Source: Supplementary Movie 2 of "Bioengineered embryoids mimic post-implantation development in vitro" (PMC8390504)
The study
The authors grow mouse embryonic stem cells (ESCs) into epiblast-like (EPI) aggregates and mouse trophoblast stem cells (TSCs) into separate aggregates in hydrogel microwells. They then place one of each together in a U-bottom low-attachment well, in serum-free N2B27 medium without added growth factors, and study how the starting conditions affect development.

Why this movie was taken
It is one of four movies comparing starting cell numbers. Here the EPI aggregate was started from about 25 ESCs and the TSC aggregate from about 100 TSCs per microwell. No inhibitor is listed. Single panel, brightfield (grey) with fluorescence overlaid. Green: GFP carried by the TSCs. Red: mCherry reporter for T/Bra (Brachyury), a gene marking the primitive streak and early mesoderm; the reporter is in the ESCs, which carry no constitutive colour label. One frame every 2 h; the printed clock runs from 76 h to 144 h of culture. Scale bar 200 µm.

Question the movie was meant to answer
Does T/Bra reporter signal appear, and if so when and where, and how do the two aggregates behave over time?

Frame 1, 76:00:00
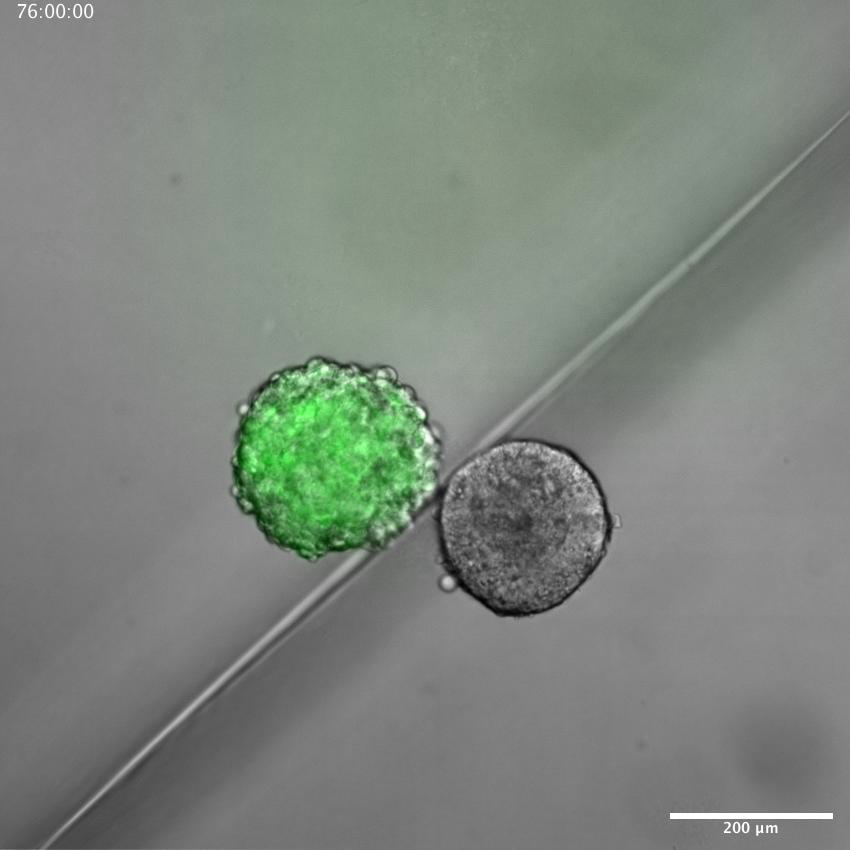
This co-culture rebuilds a conversation of the early mouse embryo, in which extraembryonic ectoderm sits against a cup of epithelial epiblast. In the embryo, epiblast Nodal sustains BMP4 in the extraembryonic ectoderm, and BMP4 in turn raises Wnt3 and Nodal signalling until posterior epiblast switches on T/Bra and forms the primitive streak. Here TSCs stand in for the extraembryonic partner and ESC-derived cells for the epiblast. Because the N2B27 contains no added growth factors, patterning signals must come mainly from the cells themselves. The experiment asks whether EPI cells activate T/Bra, whether they do so locally, and how the tissues join.

At 76 h the two tissues are still separate bodies that meet at most at a narrow point. The GFP-carrying TSCs form a ball about 250 µm across with rounded cells bulging from its surface, suggesting loose cohesion at the periphery. The unlabelled EPI aggregate, about 210 µm across, has a smooth, taut edge, as expected of tightly adherent, probably epithelial cells; its darker centre could be a small lumen or simply thicker tissue. No T/Bra reporter is detectable, so the EPI cells show no sign yet of streak-like identity, though mCherry maturation makes the reporter lag behind transcription.

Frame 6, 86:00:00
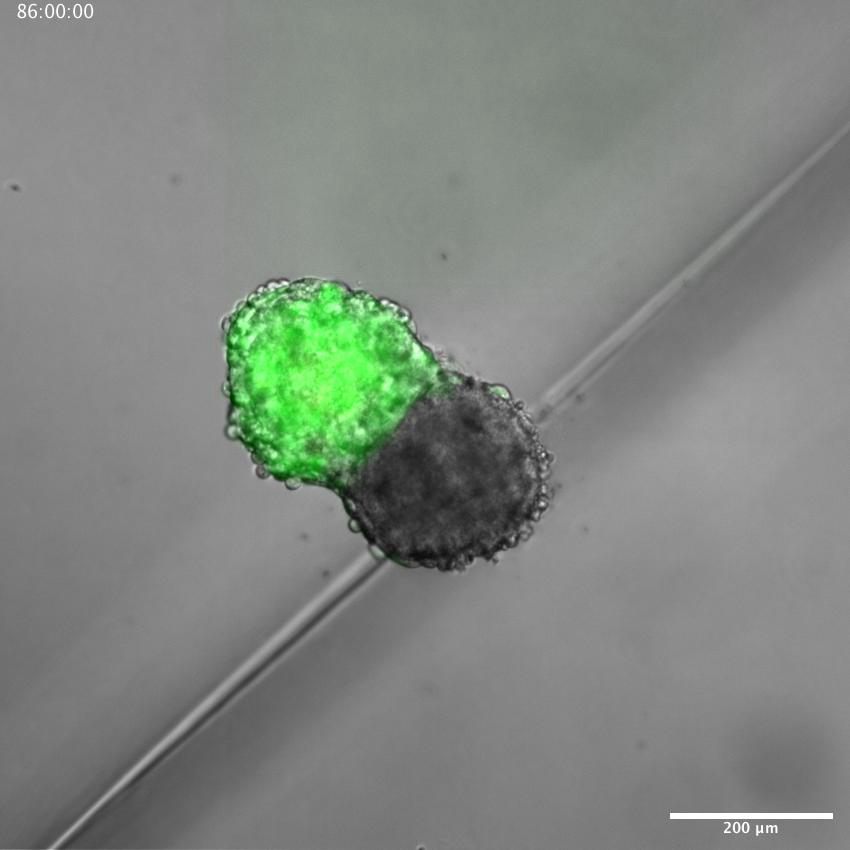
The two tissues adhere and begin to behave as one body. They are touching broadly by 78 h, and the contact then widens to a face about 180 µm long by 86 h as the joined pair turns together. Cadherin adhesion at the new face probably drives this, working against the surface tension that kept each ball round. The boundary stays sharp, so the populations join without obvious mixing, and short-range signals can now pass across a broad front.

From about 82 h, a few GFP-positive cells appear on the EPI flanks near the junction, suggesting that peripheral TSCs are spreading over the EPI surface, as a less cohesive tissue tends to do over a tighter one. The EPI aggregate enlarges modestly and darkens, consistent with thickening. Its once smooth outer edge gains rounded, mostly unlabelled cells, which could be shed or dying EPI cells or weakly fluorescent TSCs. TSC GFP brightens, though this does not establish proliferation. The EPI cells still show no T/Bra reporter, so contact alone has not produced a detectable response within about 8 h.

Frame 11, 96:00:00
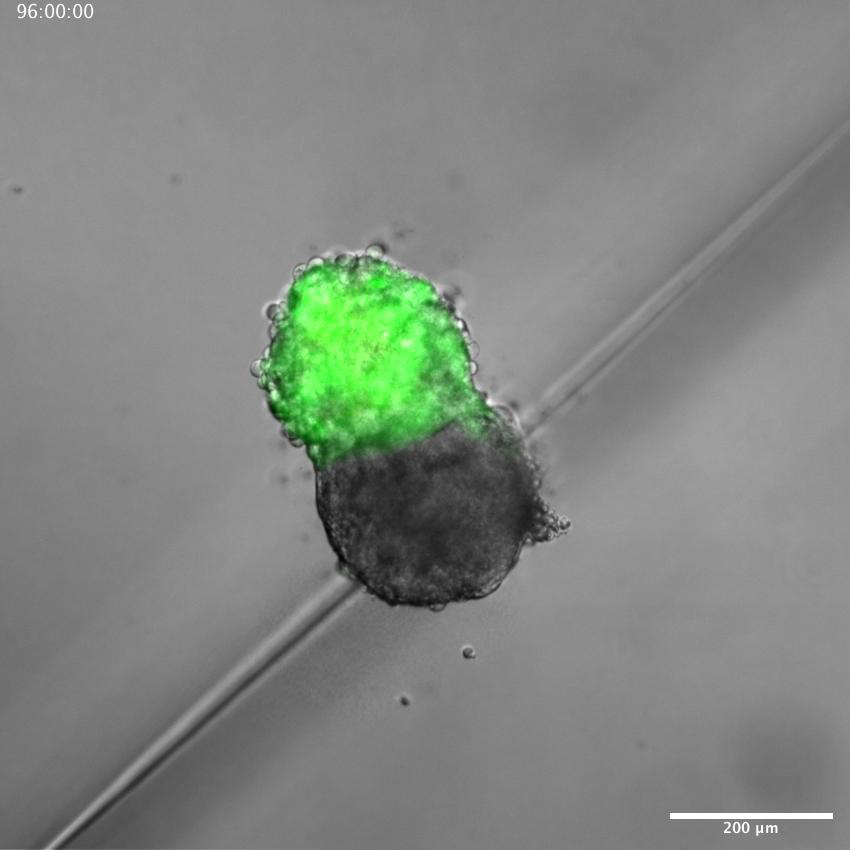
The EPI tissue grows and tidies its surface while the TSC tissue stays about the same size. The EPI body widens from roughly 230 to 260 µm and now matches or slightly exceeds its partner, consistent with continued EPI proliferation, although flattening against the junction could contribute. The contact face reaches about 215 µm and stays sharp, so adhesion is still gaining without obvious mixing.

By 92 h most rounded cells have left the EPI edge, exposing a smooth, taut contour. This favours the earlier idea that they were loose, shed or dying cells. By 94 h a remnant is gathered in a small tuft on one flank, probably debris caught there rather than tissue outgrowth. Above it, GFP-positive cells form a tongue along the EPI side, much less evident on the opposite flank, so TSC spreading has become lopsided.

The EPI cells still show no T/Bra reporter after about 18 h of contact, so any inductive signalling has yet to produce a detectable response.

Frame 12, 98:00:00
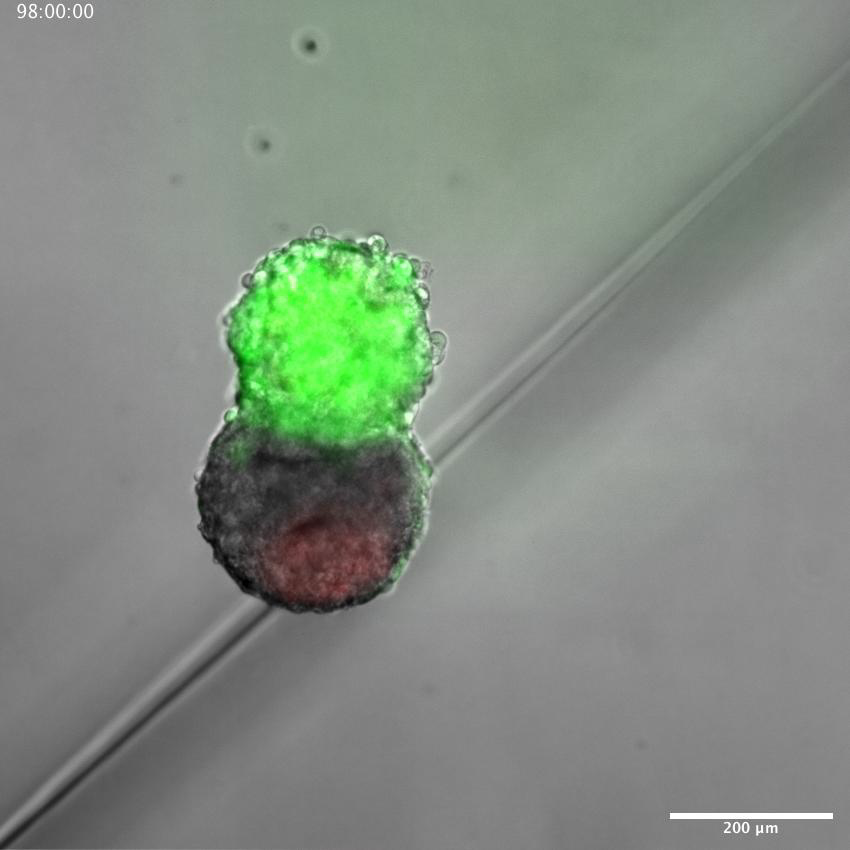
EPI cells switch on T/Bra, and they do so regionally. Reporter undetectable at 96 h now fills a domain about 160 µm wide in the half of the EPI body facing away from the TSCs, while cells beside the junction remain largely negative. So much signal in 2 h probably means transcription began earlier, with mCherry maturing since. The new background haze, which returns with handling or a medium change, probably lifted weak signal into view and exaggerates the jump; in the companion 25 ESC/25 TSC movie the reporter is already faint from about 88–90 h and also steps up at 98 h.

The position is unexpected if TSCs act as a simple short-range inducer, since in the embryo T/Bra starts in proximal posterior epiblast, near extraembryonic ectoderm. EPI cells probably amplify their own Wnt and Nodal signalling, as in gastruloids, which polarise T/Bra without extraembryonic tissue [PMC5702072]. TSCs might bias this by inhibition near the contact; this movie cannot separate these.

The EPI body is broader, nearly 290 µm, though reorientation may contribute. GFP-positive cells form a thin sheath along one flank toward the far pole. They may have spread there, but TSC GFP also steps up in this frame and the pair has turned, so cells already present could simply have become visible. The tuft has gone, supporting its reading as debris.

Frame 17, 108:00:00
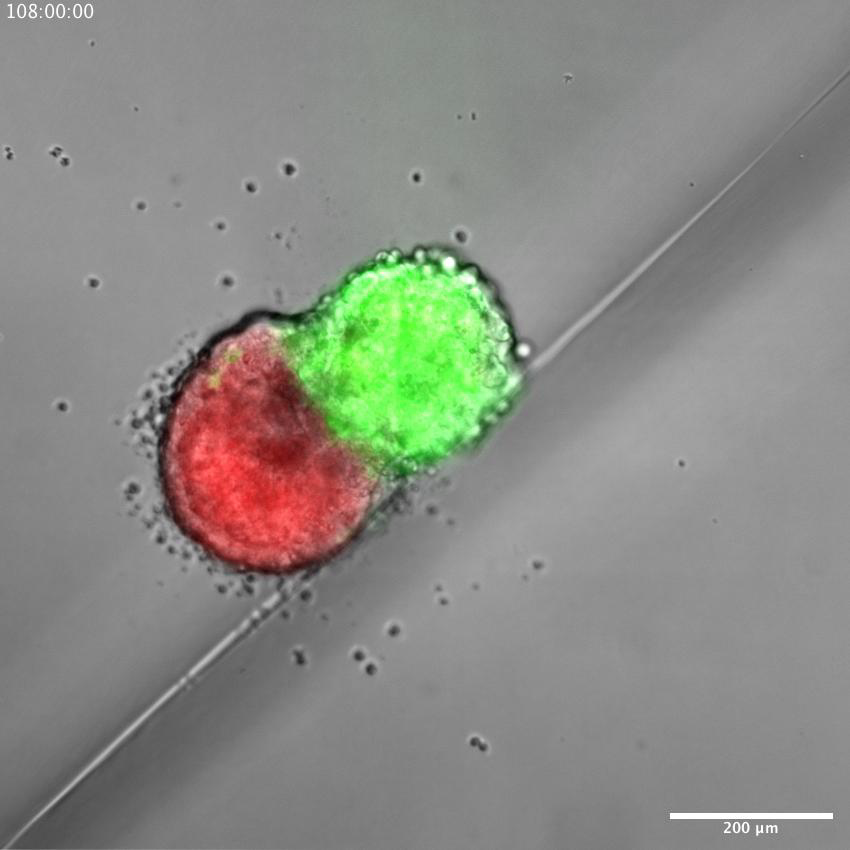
T/Bra activation spreads from the far pole through nearly the whole EPI body. The reporter fills the far half by 102 h, reaches toward the junction by 104 h, and covers almost all the tissue by 106 h while still brightening. The boundary advances roughly 90 µm in 8 h, probably by Wnt and Nodal relay between neighbours, although staggered onset with slow mCherry accumulation would look similar, and cell movement could contribute.

EPI cells at the centre of the contact remain dimmest at 108 h. TSC contact is therefore more likely to delay or dampen activation than block it, if it inhibits at all. Restricted streak-like expression has given way to near-global T/Bra, which need not mean every cell is committed to mesoderm.

The TSC–EPI boundary stays sharp, but the GFP-positive flank sheath is much reduced, leaving only small patches near the junction; those cells may have been lost or turned out of view. Small particles gather around the EPI surface, mostly after 106 h, probably shed or dying cells.

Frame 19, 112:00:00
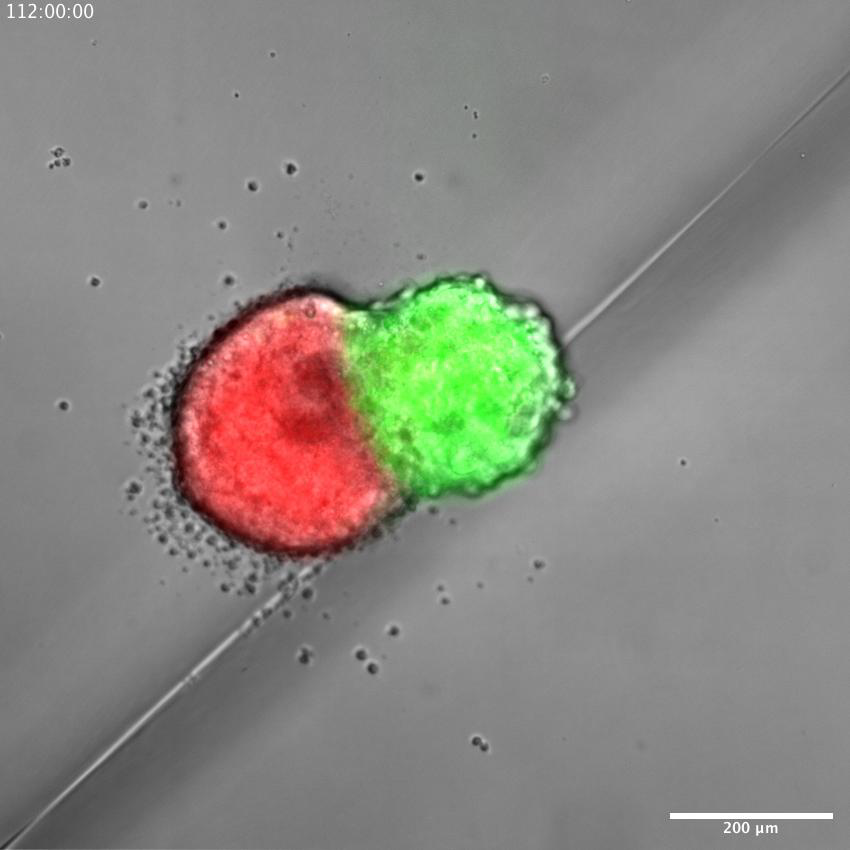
EPI cells complete their shift to near-global T/Bra expression as the reporter keeps accumulating. Cells on the flank beside the junction, still dim at 108 h, are now nearly as bright as the far half, which argues against TSC contact durably preventing activation. The remaining dim patch sits against the middle of the contact and turns with the tissue, so it belongs to the EPI body. It is also dark in brightfield, so it could be dense tissue or a small cavity as well as late-responding cells.

The contact face widens from about 215 to 250 µm and stays sharp, while EPI grows modestly and TSCs hold their size. Continued adhesion and EPI growth probably both contribute, although the pair turns, mostly after 110 h, and this may exaggerate the change. GFP-positive flank patches fade further. Particles accumulate around the far EPI pole but do not turn with it, supporting shed cells or fragments rather than attached tissue. EPI shows no elongation yet.

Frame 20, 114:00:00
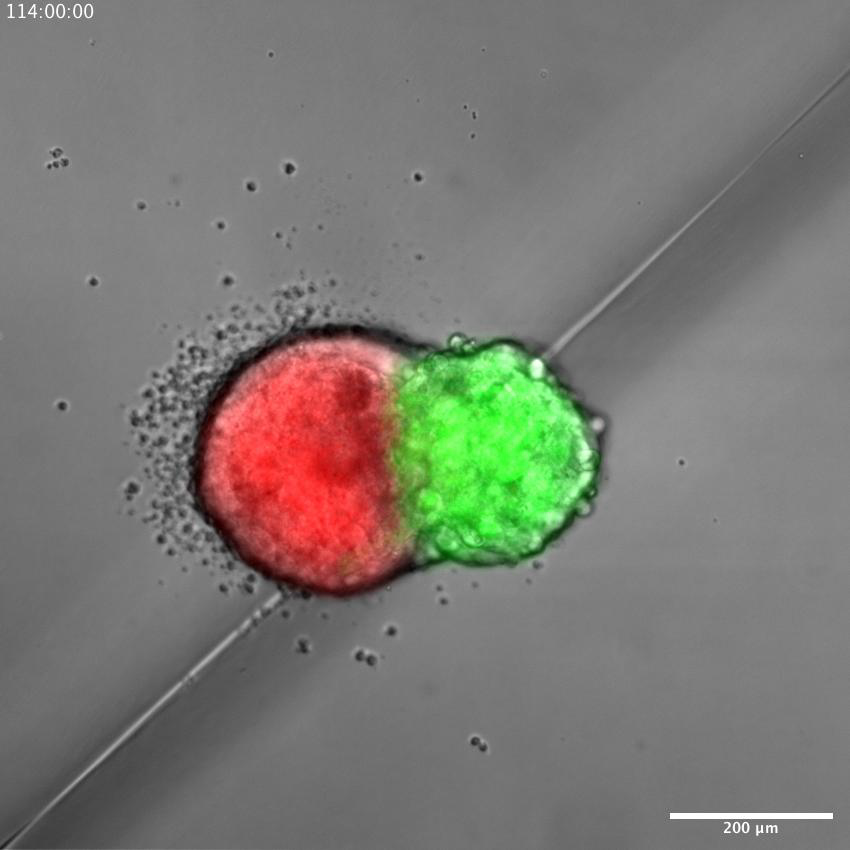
The embryoid mainly reorients this interval, with EPI cells holding near-global T/Bra expression. The joined body swings and drifts as one unit while EPI stays about 330 µm across and the contact face about 250 µm, so the widening reported at 112 h does not continue here. The adhesion evidently withstands this movement. The notch on one flank looks shallower, which could be tissue rounding together but is as easily a new viewing angle.

The dim EPI patch is now more compact, about 45 µm across and nearer one flank, with a faint band along the contact. It probably rolled with the tissue, and its darkness in brightfield still leaves a cavity or dense tissue possible. The thin zone where GFP and T/Bra reporter overlap at the junction probably reflects a tilted interface rather than mixing.

Many particles stay behind as the EPI body shifts away, confirming that they are not attached. EPI cells show neither elongation nor renewed restriction of T/Bra.

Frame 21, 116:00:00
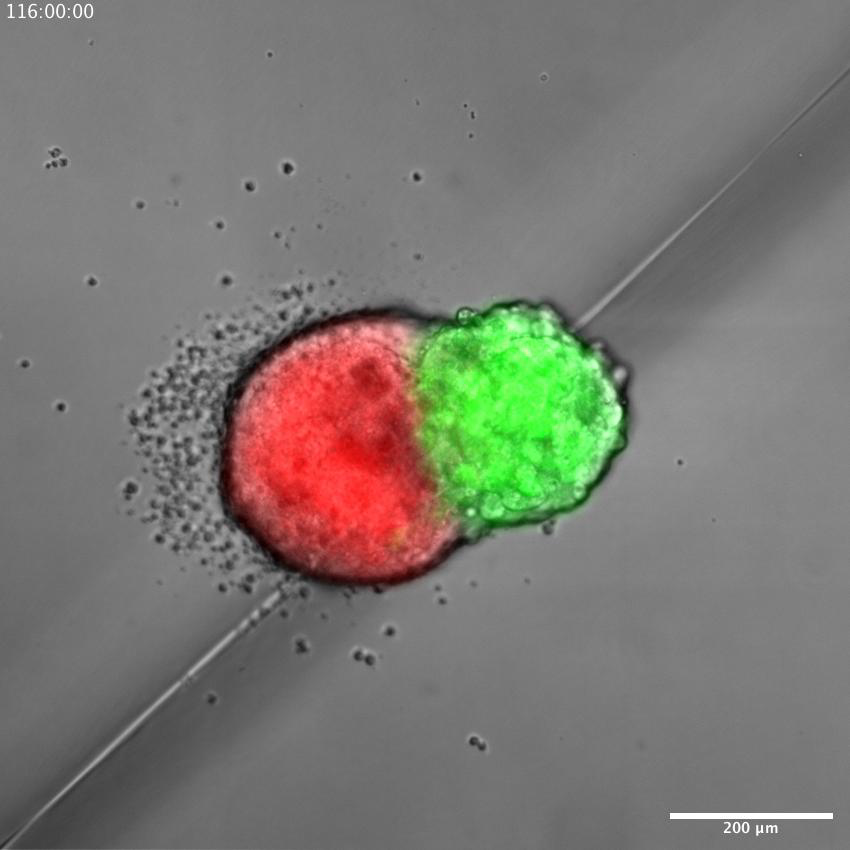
The embryoid again moves more than it develops. It shifts about 50 µm and turns roughly 10° as one unit, and the EPI body (about 335 µm) and contact face (about 260 µm) are essentially unchanged. The flank notch looks sharper again, so its shallower look at 114 h was probably a viewing angle rather than tissue rounding together.

EPI cells hold near-global T/Bra expression. The compact dim patch and the faint band beside the contact keep their places within the tissue as it turns, so both are stable features of the EPI body, but a small cavity, dense tissue or low-expressing cells remain possible for the patch.

A faint GFP-positive spot, some 60 µm from the junction, also travels with the EPI body. It is probably a few TSCs left on the EPI surface from the earlier flank sheath, so at least some of those cells may have stayed attached. The debris cloud stays where it was, and EPI cells still show no elongation.

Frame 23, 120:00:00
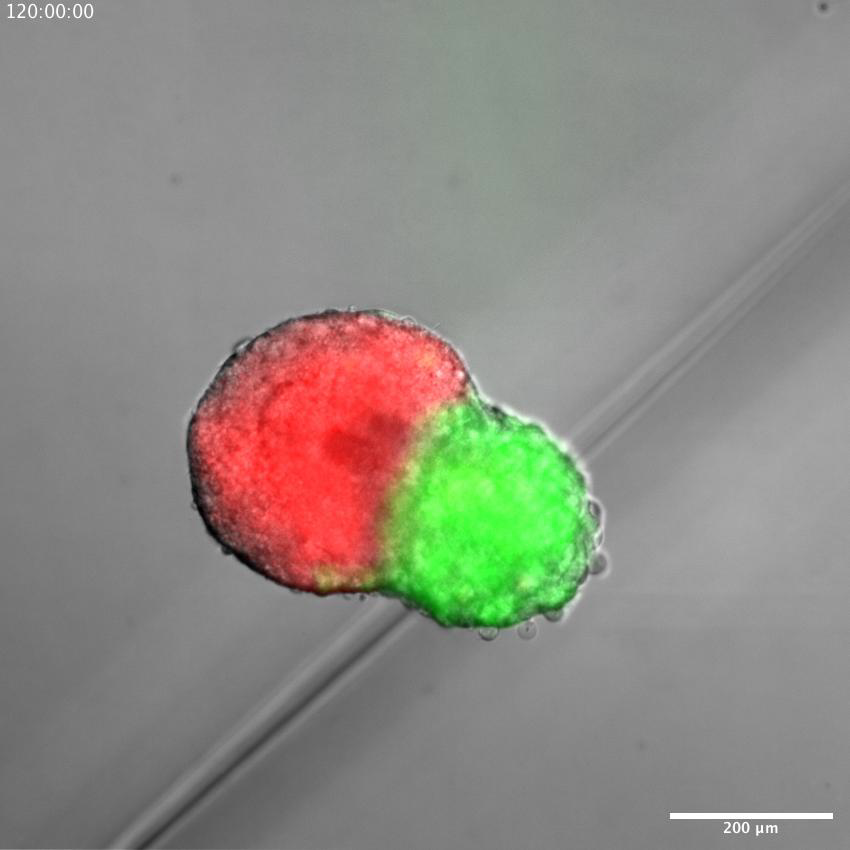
The EPI cells keep near-global T/Bra expression, and the tissues stay firmly joined through what was probably a medium change. Almost nothing changes until 118 h. By 120 h the embryoid has swung about 35°, the particle cloud has vanished and background haze has returned, as at 98 h. Removal of the cloud in one step fits shed cells or fragments lying loose in the well, while the intact contact, still about 255 µm, shows strong TSC–EPI adhesion.

The EPI body measures about 350 µm, though part of the increase may be the new view. The dim region now appears as a broader patch, nearly 100 µm long, against the middle of the contact; the compact patch and band may be overlapping in this projection. The paler far rim could reflect thinner tissue or focus rather than declining T/Bra.

GFP-positive spots appear on both EPI flanks, so some TSCs probably remain on its surface. Rounded cells protrude from the TSC edge, perhaps being shed. The EPI tissue still shows no elongation.

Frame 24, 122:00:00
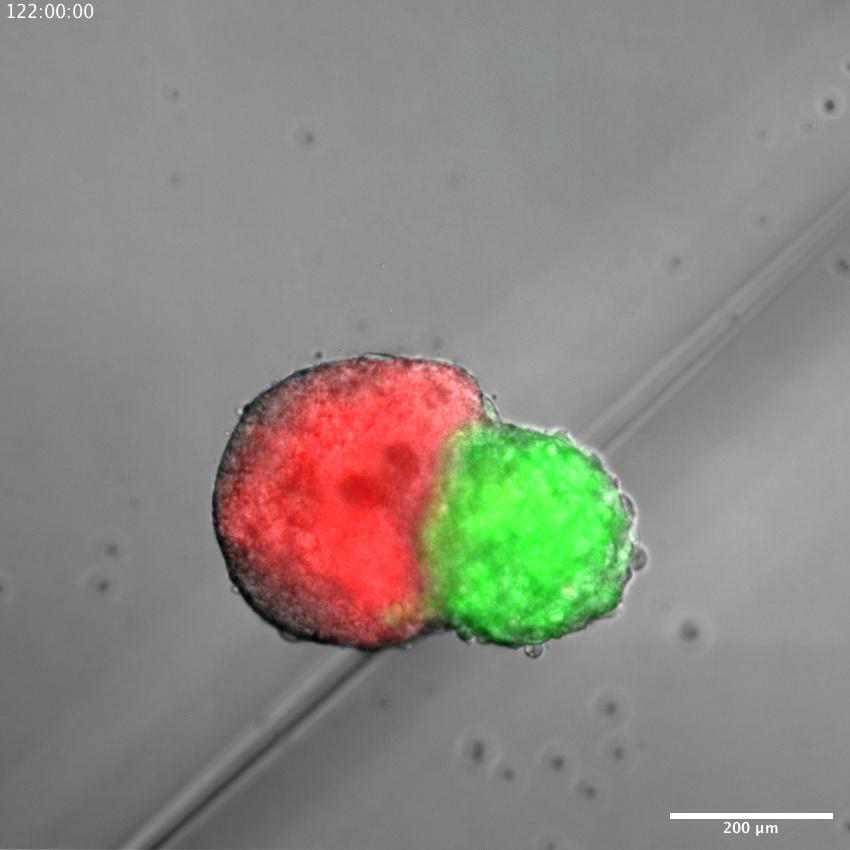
The EPI cells still express T/Bra through most of the tissue, but reporter signal is now noticeably weaker around the far pole and one flank than in the interior and beside the TSCs. At 120 h I put the paler rim down to thinner tissue or focus. Its broadening makes an early decline in peripheral T/Bra possible, but the pair has turned about 10°, so a changed view remains likely.

The single dim region now resolves into two rounded patches, each about 40–50 µm across, within the EPI tissue near the contact. That supports the suggestion that separate features overlapped in projection; small cavities, dense tissue and low-expressing cells all remain possible.

The contact holds at about 250 µm. The EPI shoulder bulges more sharply over one side of the junction, where a thin, faintly GFP-positive flap spans the notch, probably TSCs. Fewer rounded cells cling to the TSC edge and loose particles reappear in the well, consistent with shedding or resettled debris. The EPI tissue shows no clear elongation.

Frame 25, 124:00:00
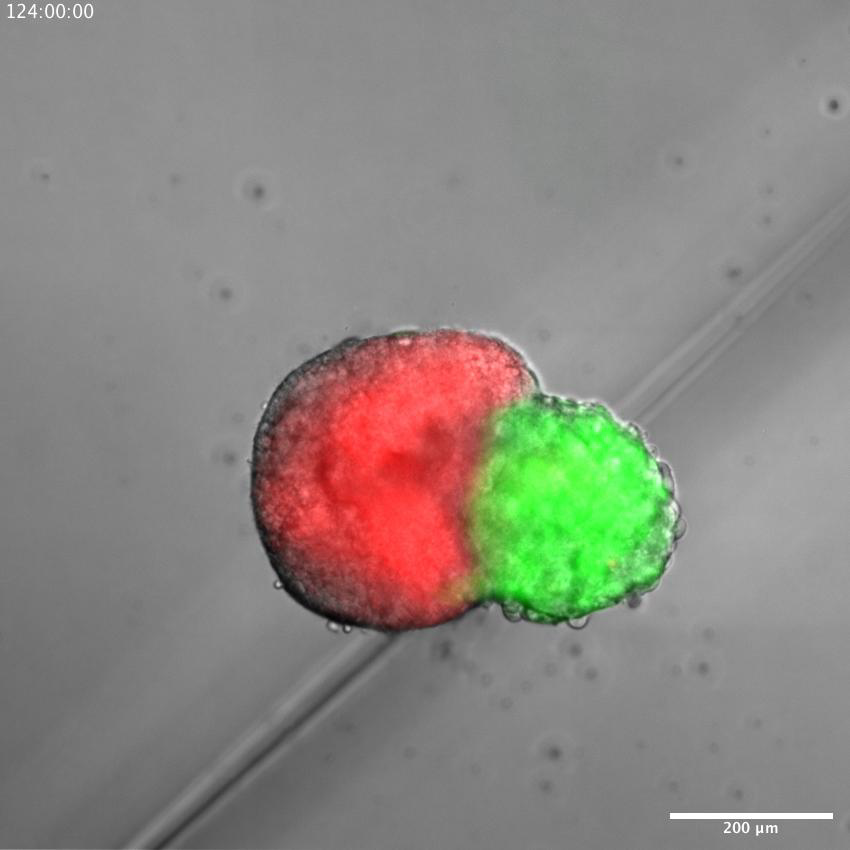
The EPI cells increasingly divide into a strongly T/Bra-positive interior, extending toward the TSCs, and a weaker outer zone. The pale zone deepens around the far pole and adjoining flanks, and a curved edge now separates it from part of the bright core. The embryoid drifts about 55 µm with little in-plane turning, so the case for real peripheral decline is a little stronger than at 122 h. Outer cells may be leaving the T/Bra state, but mCherry outlasts transcription, and rolling, focus or thinner tissue at the rim could give the same pattern.

The two dim patches blur into one irregular region, so they may overlap again through a slight roll; nothing here shows two cavities fusing. The TSC–EPI contact remains sharp and broad, with EPI bulging over one side, but the thin flap at the notch is less distinct. More clear, rounded bodies fringe the TSC edge, probably blebs or dying cells, so the decrease at 122 h did not last. EPI cells still show no clear elongation.

